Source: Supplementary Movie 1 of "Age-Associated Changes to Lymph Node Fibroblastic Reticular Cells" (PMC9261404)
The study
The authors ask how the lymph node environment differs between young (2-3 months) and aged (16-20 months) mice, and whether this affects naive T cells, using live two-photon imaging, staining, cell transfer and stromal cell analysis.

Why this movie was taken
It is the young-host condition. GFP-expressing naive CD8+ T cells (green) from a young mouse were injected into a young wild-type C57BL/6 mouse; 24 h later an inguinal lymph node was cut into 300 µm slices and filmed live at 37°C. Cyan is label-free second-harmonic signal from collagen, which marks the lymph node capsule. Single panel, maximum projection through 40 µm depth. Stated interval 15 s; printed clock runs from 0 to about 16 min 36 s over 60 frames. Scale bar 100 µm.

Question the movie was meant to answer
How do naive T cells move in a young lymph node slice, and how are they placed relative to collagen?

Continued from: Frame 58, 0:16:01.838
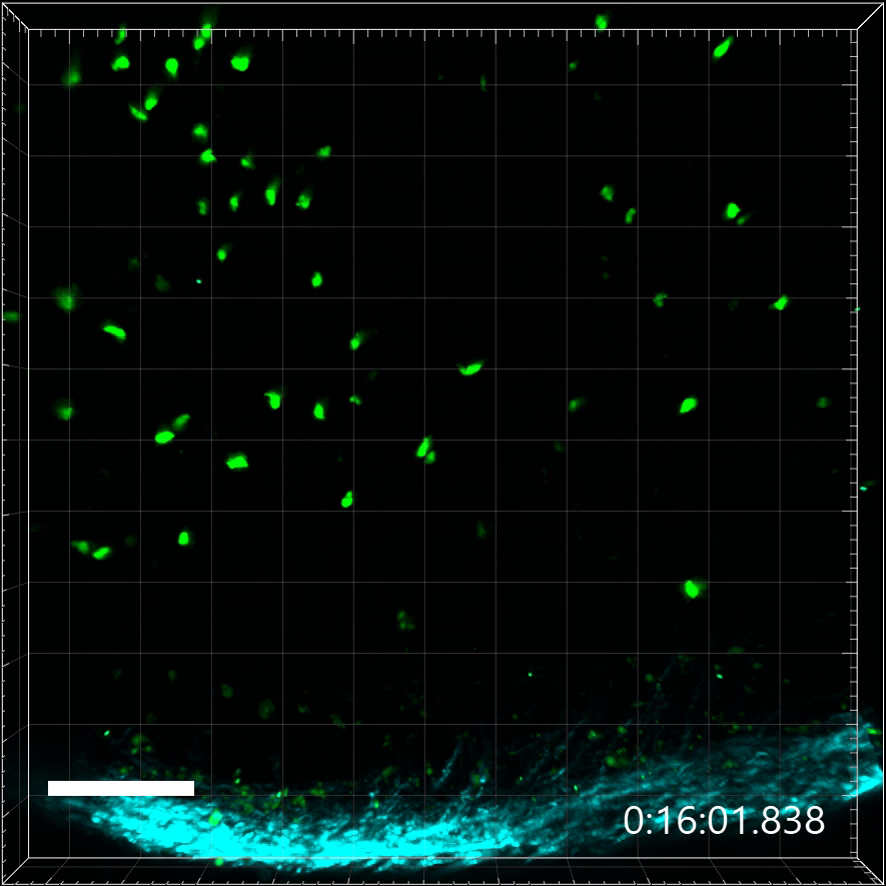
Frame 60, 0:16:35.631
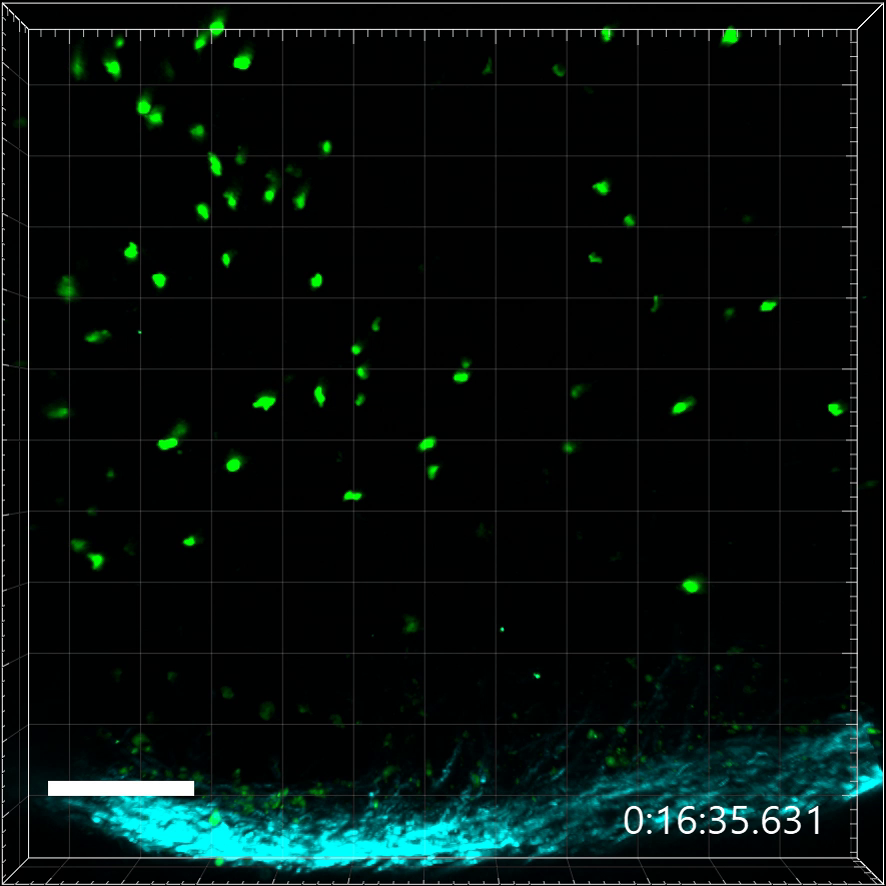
The naive T cells end the recording with most still surveying individually. In the dense region, a close pair opened from about 8 to 19 µm as one member crawled toward the capsule while the other shifted little. Deeper in, another pair merged, then reopened within 34 s, so that overlap was fleeting. Elsewhere one cell swung from upright to transverse with little displacement, probably repolarising.

Two dim cells in the dense region brightened over at most 8 µm while one nearby faded as it moved about 13 µm; in the far cluster, one bright cell almost vanished as another brightened farther along the slice. Opposite changes on both sides weaken the slice tilt left open earlier and favour separate depth migration.

The bright cell closest to the collagen stayed paused. Across about 16.6 min, most naive cells paused, turned and ran without visibly settling in the capsule, keeping mostly deep to it, but three in the dense region never left their spots, moving no more than about 7 µm while others passed. The sparse band may simply offer less T-zone footing, but unlabelled stroma leaves this untested.

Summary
Naive CD8+ T cells search a lymph node for antigen by crawling. In other work, CCL19 and CCL21 from fibroblastic reticular cells act on CCR7 and explain part of this motility, reticular-cell lysophosphatidic acid adds to it, and myosin IIA supplies contraction (PMC4755752). With no blood or lymph flow, this slice shows the crawling alone.

The transferred cells were already spread singly at 0:00, mostly deep to the capsule. Most then ran, paused and turned on separate courses while the collagen stayed fixed. Tracked cells averaged about 11 µm/min in projection, within the 10-15 µm/min known for naive T cells (PMC4755752). The fastest run seen covered about 39 µm in 67 s, peaking near 39 µm/min (2:32-3:39). Cells stretched and then compacted ahead (1:58, 3:06), or forked and settled on one axis (12:56-14:04). Pairs kept forming and opening, typically within about a minute, although one small group stayed together for over four minutes (8:10-12:56). Three cells in the dense region never left their spots. Many cells brightened or faded, probably by moving through the imaged depth. By 16:36 most were still dispersed and crawling.

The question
This movie answers partly. Most naive T cells in this slice crawl individually, in bouts, with no evident shared direction (0:51, 3:06, 3:39, 4:30). The speeds of single runs are picked examples, and all speeds ignore depth. For placement, all but at most one of the 41-56 bright T cells lie over 100 µm from the dense capsule at 0:00, 3:06, 7:36, 12:05 and 16:36. A few enter the sparse band, some within tens of microns of collagen, and move toward it (7:36), along it (12:05) or away (4:30, 14:04); none visibly settles in it. Collagen is therefore neither an evident destination nor a trap, although its influence is untested. A common tracking measure gave about 12 µm/min here, 5 in the study's aged, highly fibrotic slice and 10 in its aged, less fibrotic slice. Fast crawling is therefore not unique to youth, but one slice of each kind cannot separate age from fibrosis.

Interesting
1. T cells cross the sparse band in both directions but remain few there (4:30, 7:36, 16:36). It may be follicle, entered but poorly supplied with CCR7 ligands. Confidence is high for sparse occupancy and low for its cause. B220, CCL21 and reticular staining of the same slice, with residence times by zone, would test it.

2. Some T cells lined up in single file (6:45, 7:36) or advanced together with their spacing kept (12:05), suggesting shared reticular tracks. Confidence is low, because chance and depth overlap can mimic this and one file broke up (12:56). Labelled reticular cells, 3D tracking and comparison with randomised tracks would test it.

3. Three bright cells in the dense region stayed within about 7 µm of one spot from 0:00 to 16:36 while neighbours came and went. They could be held by a dendritic cell, trapped by cutting, or poorly motile; T cells elsewhere differ persistently in speed (PMC7237209, mainly zebrafish). Confidence is high that they are stationary and low on cause. Labelled dendritic cells, a calcium reporter and a viability dye would test it.

